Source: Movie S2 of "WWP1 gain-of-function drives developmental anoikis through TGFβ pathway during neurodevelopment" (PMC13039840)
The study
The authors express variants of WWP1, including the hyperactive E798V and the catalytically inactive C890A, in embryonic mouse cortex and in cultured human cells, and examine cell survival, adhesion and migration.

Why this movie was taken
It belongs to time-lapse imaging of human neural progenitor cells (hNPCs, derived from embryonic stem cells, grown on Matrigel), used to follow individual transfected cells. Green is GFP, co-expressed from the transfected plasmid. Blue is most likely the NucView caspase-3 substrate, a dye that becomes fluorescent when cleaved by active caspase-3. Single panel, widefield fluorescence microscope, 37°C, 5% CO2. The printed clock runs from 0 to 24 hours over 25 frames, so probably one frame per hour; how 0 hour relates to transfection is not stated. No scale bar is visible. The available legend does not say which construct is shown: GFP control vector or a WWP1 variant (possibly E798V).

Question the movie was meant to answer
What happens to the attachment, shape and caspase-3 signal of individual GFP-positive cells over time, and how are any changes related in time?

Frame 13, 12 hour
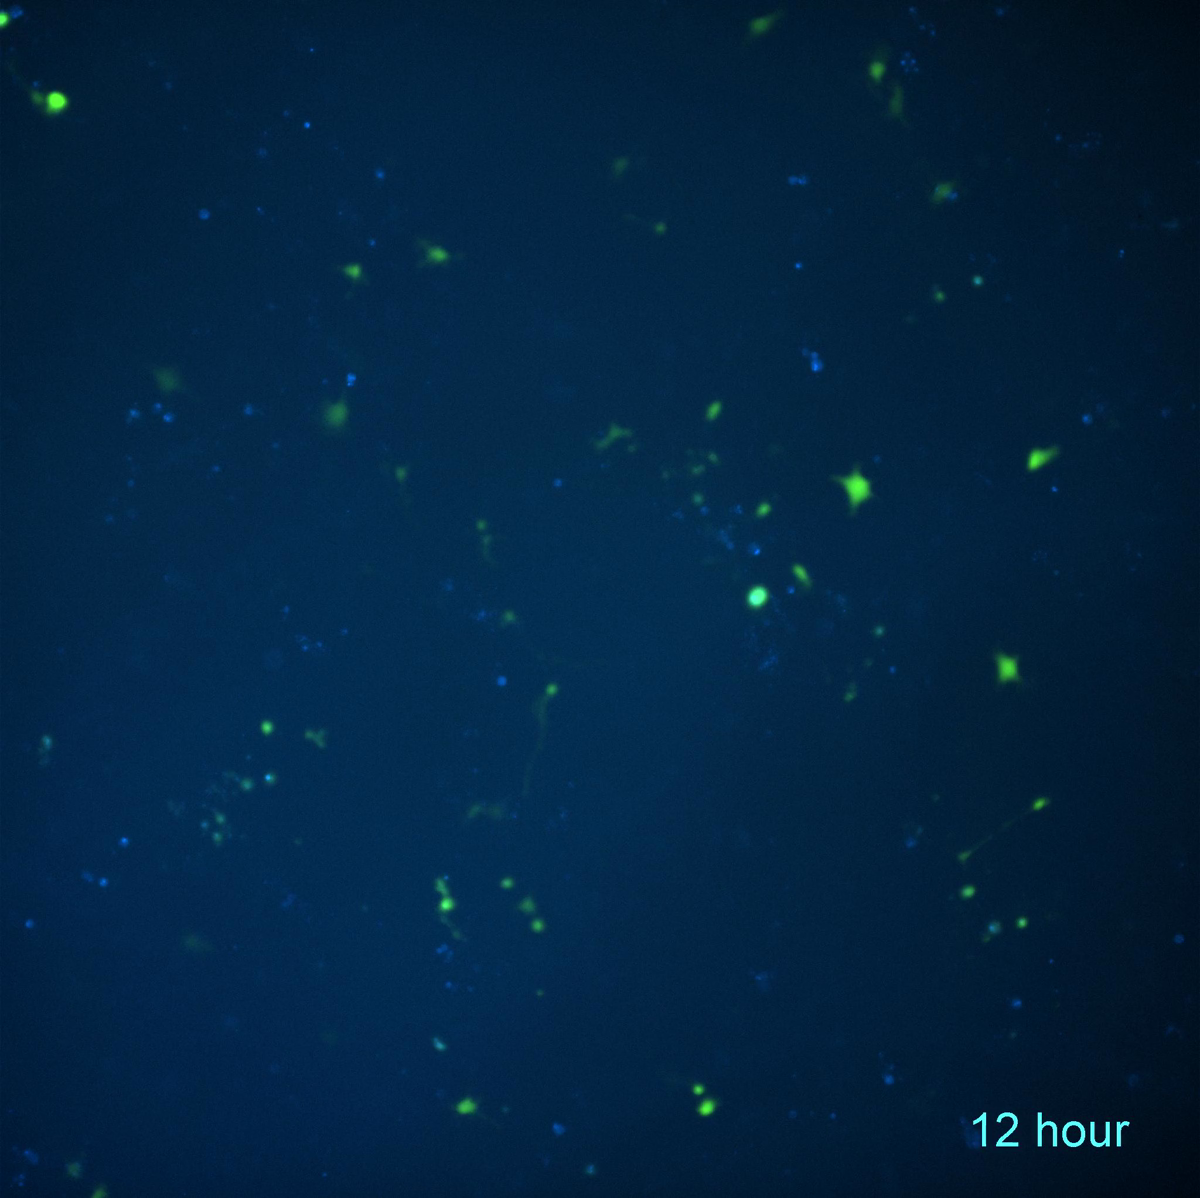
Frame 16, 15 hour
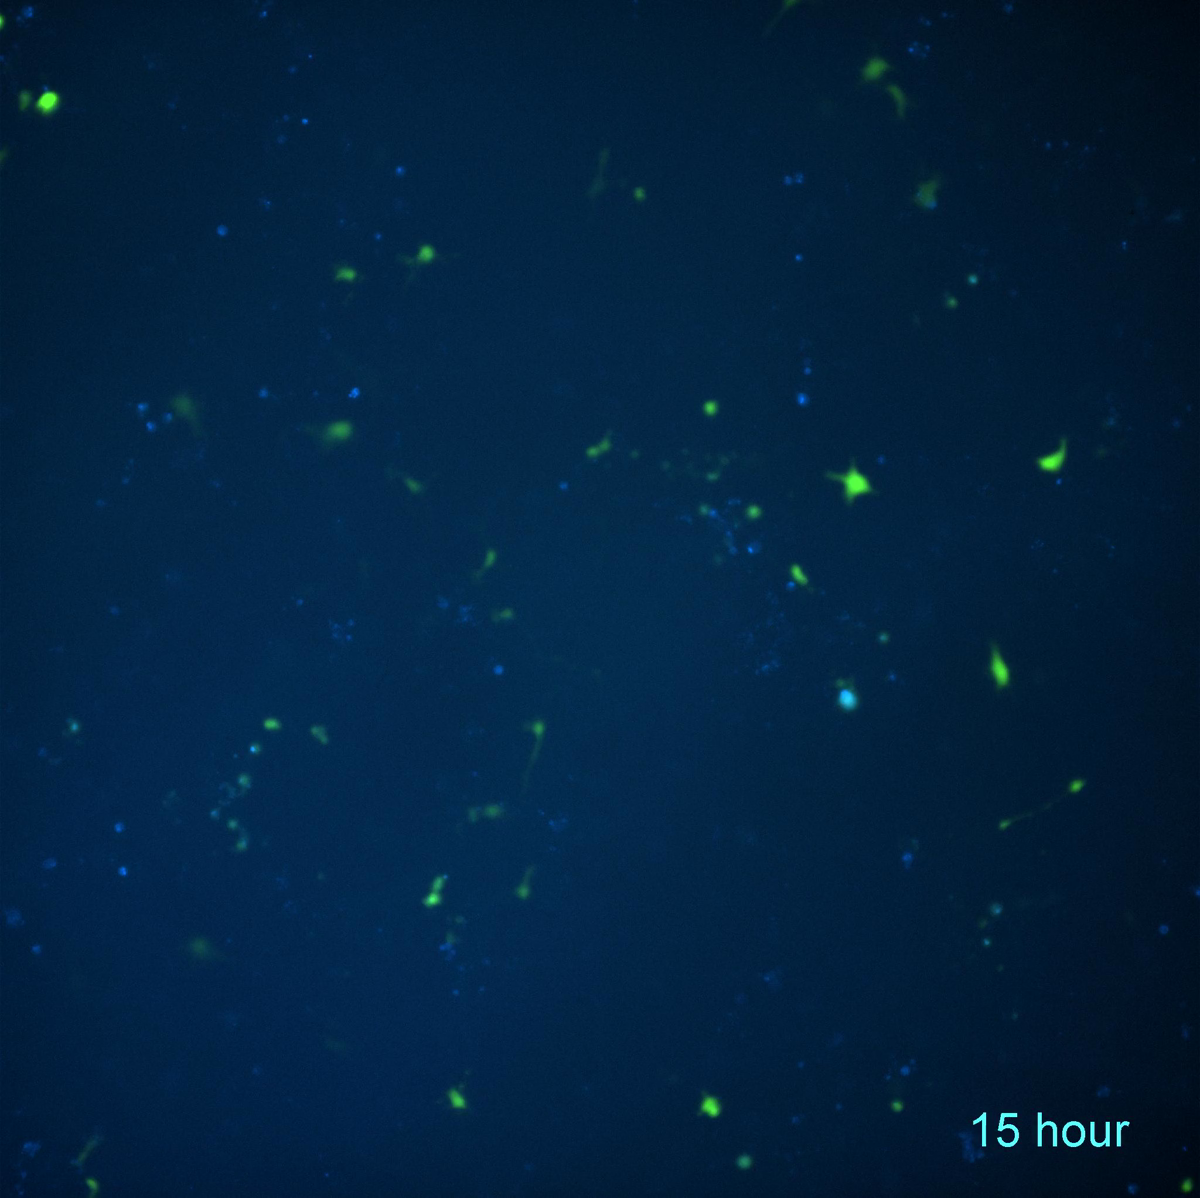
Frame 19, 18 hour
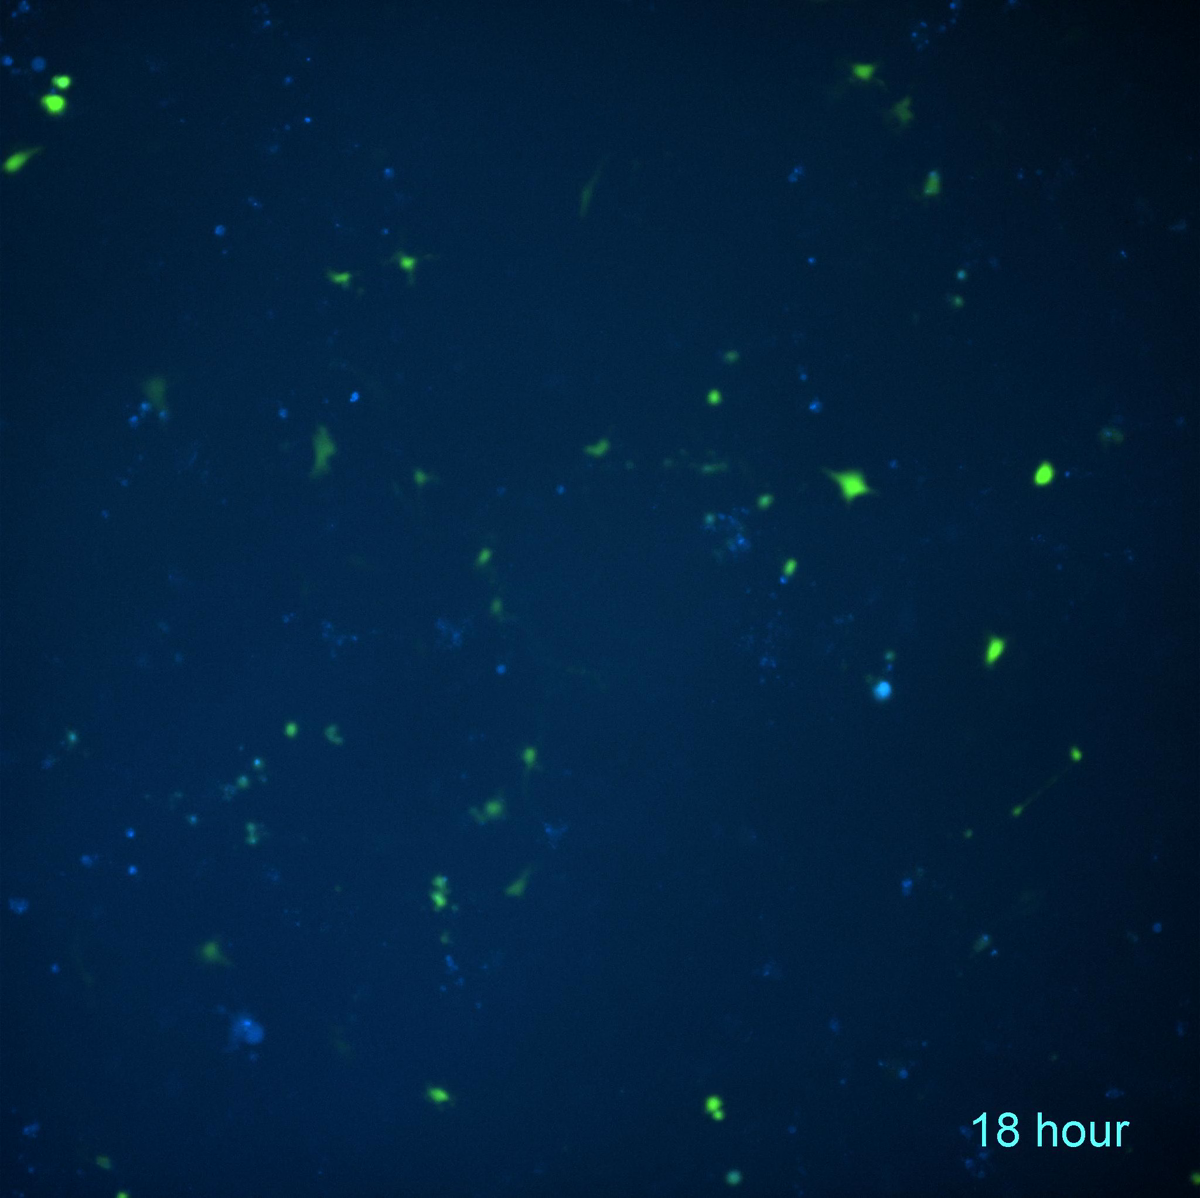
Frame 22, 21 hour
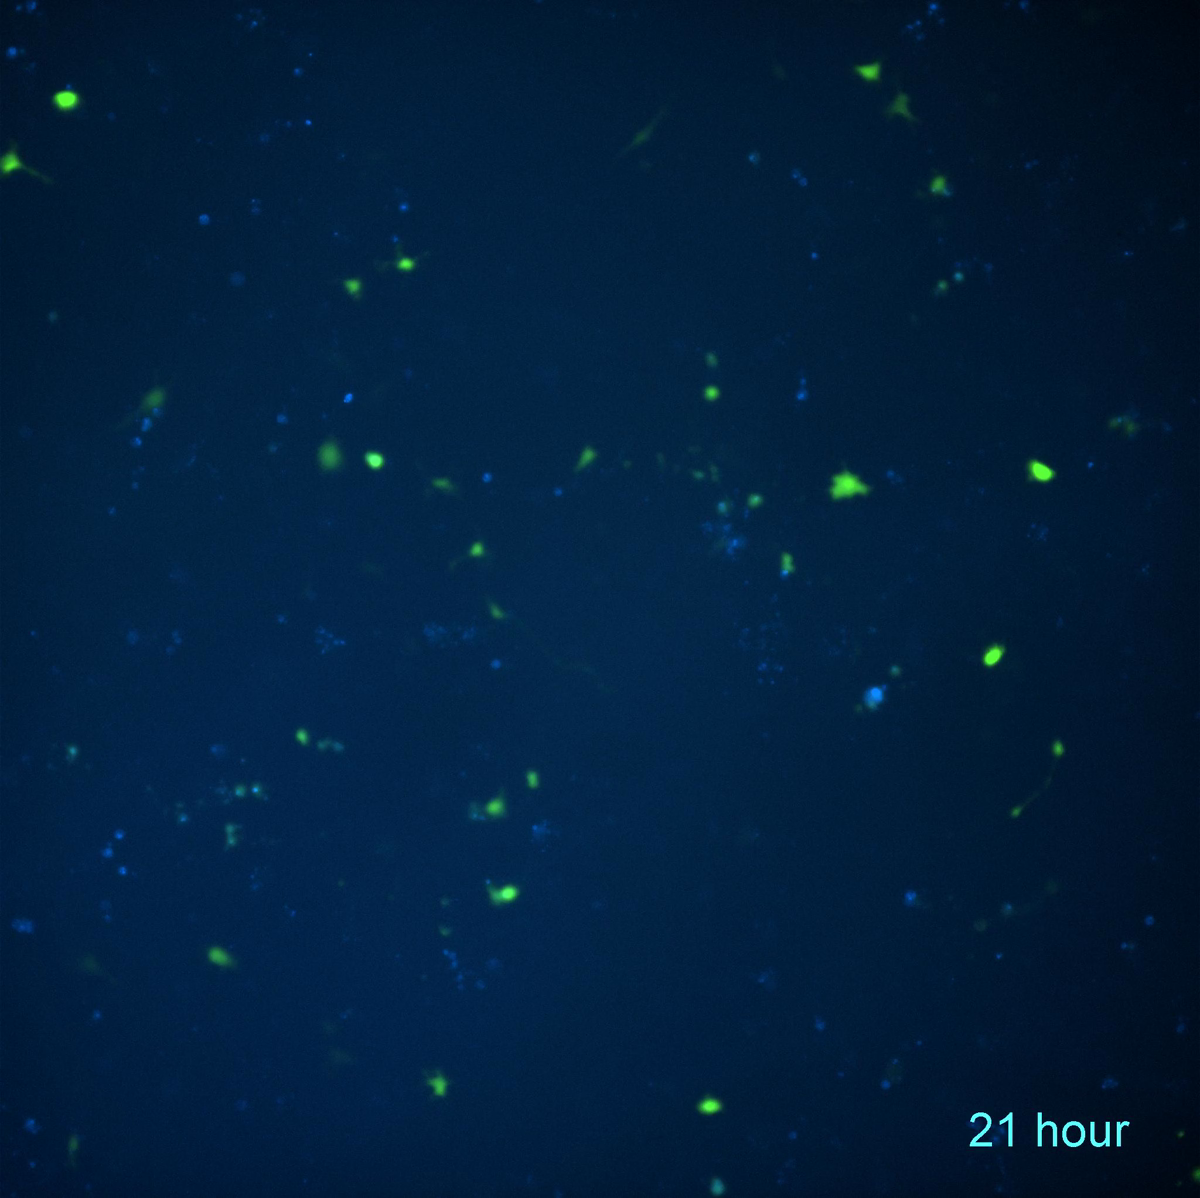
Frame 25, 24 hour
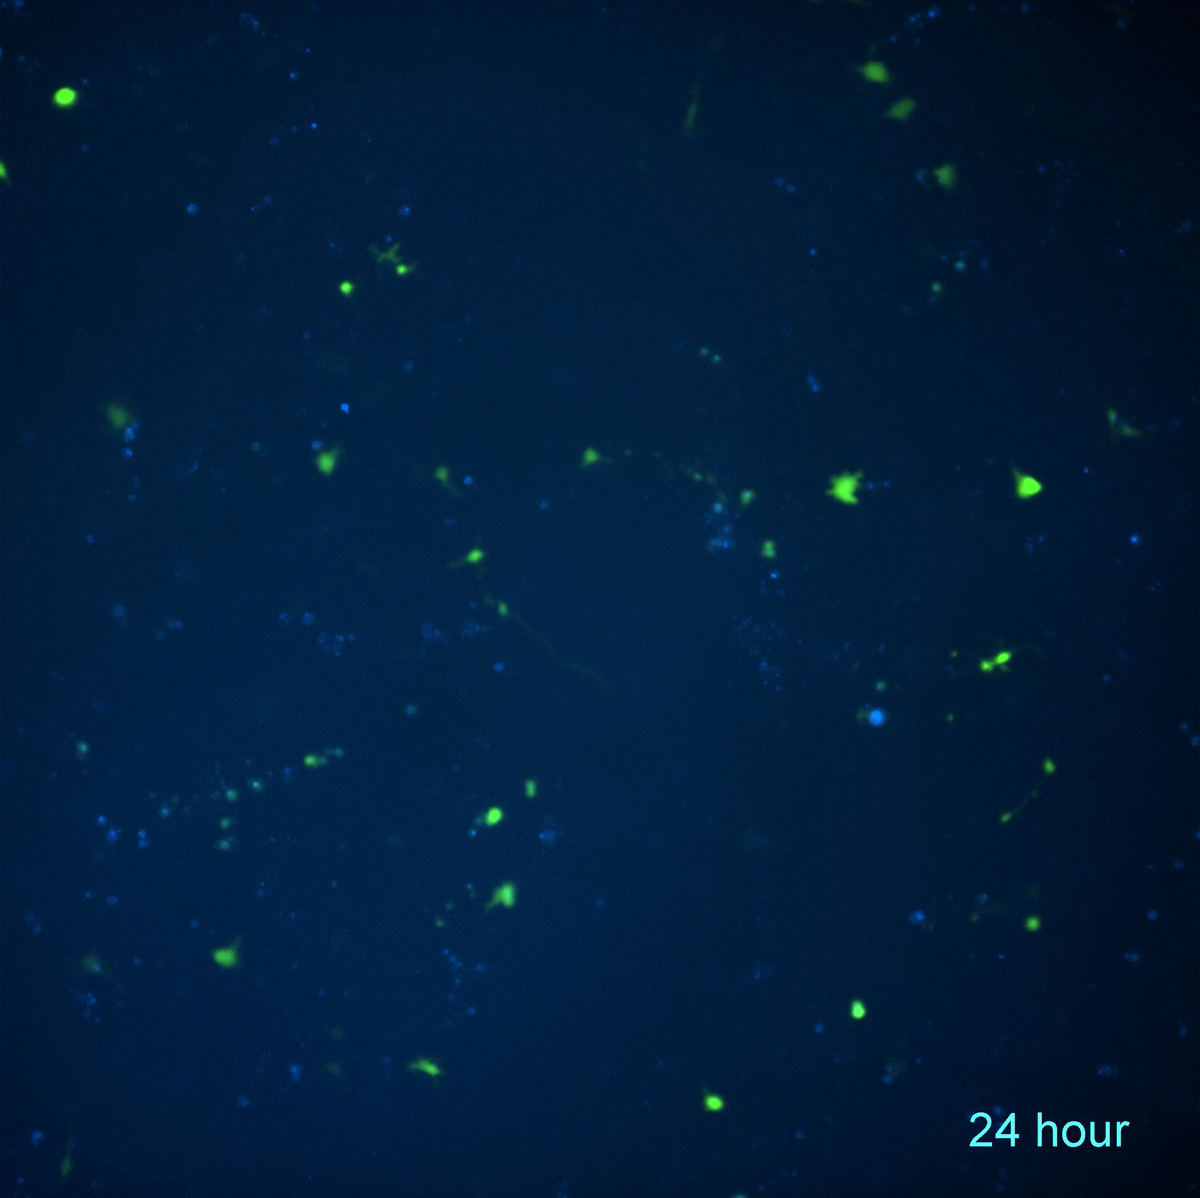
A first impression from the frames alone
A caspase-positive remnant is displaced toward a living-looking neighbour and merges with it, possibly pulled in or engulfed. Frames: the remaining doublet lobe stays at one place from about 5 to 17 hours. Between about 18 and 20 hours it shifts toward the tapered cell, which itself hardly moves, and the two become one compact, GFP-bright, lobed mass that persists to 24 hours. The shift points toward the neighbour and is not in line with the lower-right drift of loose bodies. Established knowledge: neural progenitors can engulf apoptotic cells. Inference: the tapered cell may have reached the remnant, drawn it in and begun efferocytosis. Adhesion of a loosened remnant or overlap in projection remain possible.

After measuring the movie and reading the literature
Loosened progenitor moves onto a neighbour and stays
In one event in one movie, a rounded GFP-bright human neural progenitor body that had held its place for about 14 hours moved roughly 80 pixels in two hours onto a nearby GFP-positive cell and stayed there to the end; whether it stuck, crawled, was pulled or was eaten is untested, and nothing measured specifically points to eating.

Uptake, pulling and adhesion are all untested here: hourly widefield frames cannot show what is inside what, or what moved. What is seen is one event in one of two movies.

Movie S2 follows human neural progenitors expressing hyperactive WWP1 E798V with a caspase-3 dye. One rounded body, left over from a pair whose other half turned blue and disappeared, stayed within about 12 px for 14 hours. It then moved 48 px in one hour and reached a tapered neighbour in the next, while the neighbour moved 4 px at most. The stage was still and debris beside it hardly moved. The step is among the three largest of 554 linked hourly steps. The first reader's displacement is therefore real, and the proposed refutation by nearby debris fails.

The labels are weaker. The body's blue/green ratio was only 0.11-0.20, against 0.03 to 1.42 in a cell that clearly died in the same field. The neighbour, called living-looking, seems to have shed about half its green signal eight hours earlier. The joint mass is no brighter than the two parts summed.

Engulfment has little behind it. Green did not fall over four hours, and no green bridge spanned the gap in any of three frames beforehand. Some measurements lean the other way. Separate peaks were found in only two of five joint frames, and blue fell by about a third, part of it a speck left behind. Neither shows uptake, but uptake is not excluded.

I favour a loosened body that came to rest against a neighbour, about 50%. It flattened before moving and left a strand behind, and a freely moving body in the field had the same green total and blue/green ratio. Against this, that body went down and right, not up and right, and a round body at the top left touched a cell and left. Active crawling of a living cell remains at about 27%, since flattening fits it equally.

None of the other ten automatic merge hits, six of them in the GFP movie, was a body arriving and staying. The paper's Figs 2 and 3 count detachment and caspase signal, not contacts. Neural stem cells are known to adhere within seconds of contact; what is left as new is a single unforced example. Cell-in-cell uptake is shown in Pals1-mutant progenitors, but not here.

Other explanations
(a) Active migration or re-spreading of a living cell, then contact: about 27%. For: green total steady at 34-41k from frame 6 to 20, no strong blue switch, flattening before the move, arms and a tapered foot later. Against: none of 410 linked steps of low-blue objects reached 40 px (steps capped at 70 px), and B/G is above the low-blue baseline. 
(b) Pulled in by a neighbour process or tether: about 10%. For: it ended at the neighbour, whose tip pointed at it in frame 20. Against: no green bridge in 3 of 3 frames before the jump (17-19); gap minimum 1.5-2.4 grey levels against a background maximum of 1.4-2.7. A dim filopodium, or one existing only between frames, would be missed.
(c) Efferocytosis or entosis-like uptake: about 6%. For: single peak in 3 of 5 joint frames; blue fell from 7.7k before contact to 5.2k at the end, about 1k of it the punctum left behind; compact outline. Against: green not lost over 4 h, no enclosing rim, clear apoptosis of the cargo not shown. Uptake with slow acidification is not excluded.
(d) Overlap in projection without adhesion: about 6%. For: no z information. Against: joined for 5 of 5 frames while the mass shifted and reshaped.
(e) Stage drift or splice artefact: about 1%.

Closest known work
Nearest: PMC3367915 (opened, passages): optical-trap imaging of neural stem/progenitor cells, irreversible adhesion in about 5 s by filopodia or membrane. Same: one progenitor joins another on contact. Differs: healthy cells brought together by a trap, no caspase dye, no WWP1. What is left as new: one unforced example in a WWP1 E798V culture.
PMC9816111 (opened, passages): entosis-like cell-in-cell structures in Pals1-mutant mouse cortical progenitors, with membrane label and 10-min frames. Differs: internalisation was shown there, not here.
PMC5505699 (abstract only): mitotic de-adhesion permits entosis in epithelial cells.
Phagocytosis by neural progenitors is recalled, not tested: checks returned no paper showing it for human progenitors.

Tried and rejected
Stage drift: rejected (0-2 px; a first attempt in a check failed on a software option). Nearby debris moving along: rejected. Green gain on merging: explained by addition. 'Low-blue cells never move this far': my first reading, withdrawn, because the 70 px cap hid loose low-blue bodies. 'Two lobes persist': narrowed to 2 of 5 joint frames. Green bridge before the jump: none in 3 of 3 frames. Repeat of the event: 11 merge hits viewed, 1 is this event, 0 others are arrivals that stuck. The S1 apoptotic body that touched a cell and was gone from beside it an hour later is one contact without uptake, its identity between frames inferred. The supplement's image pages could not be opened.

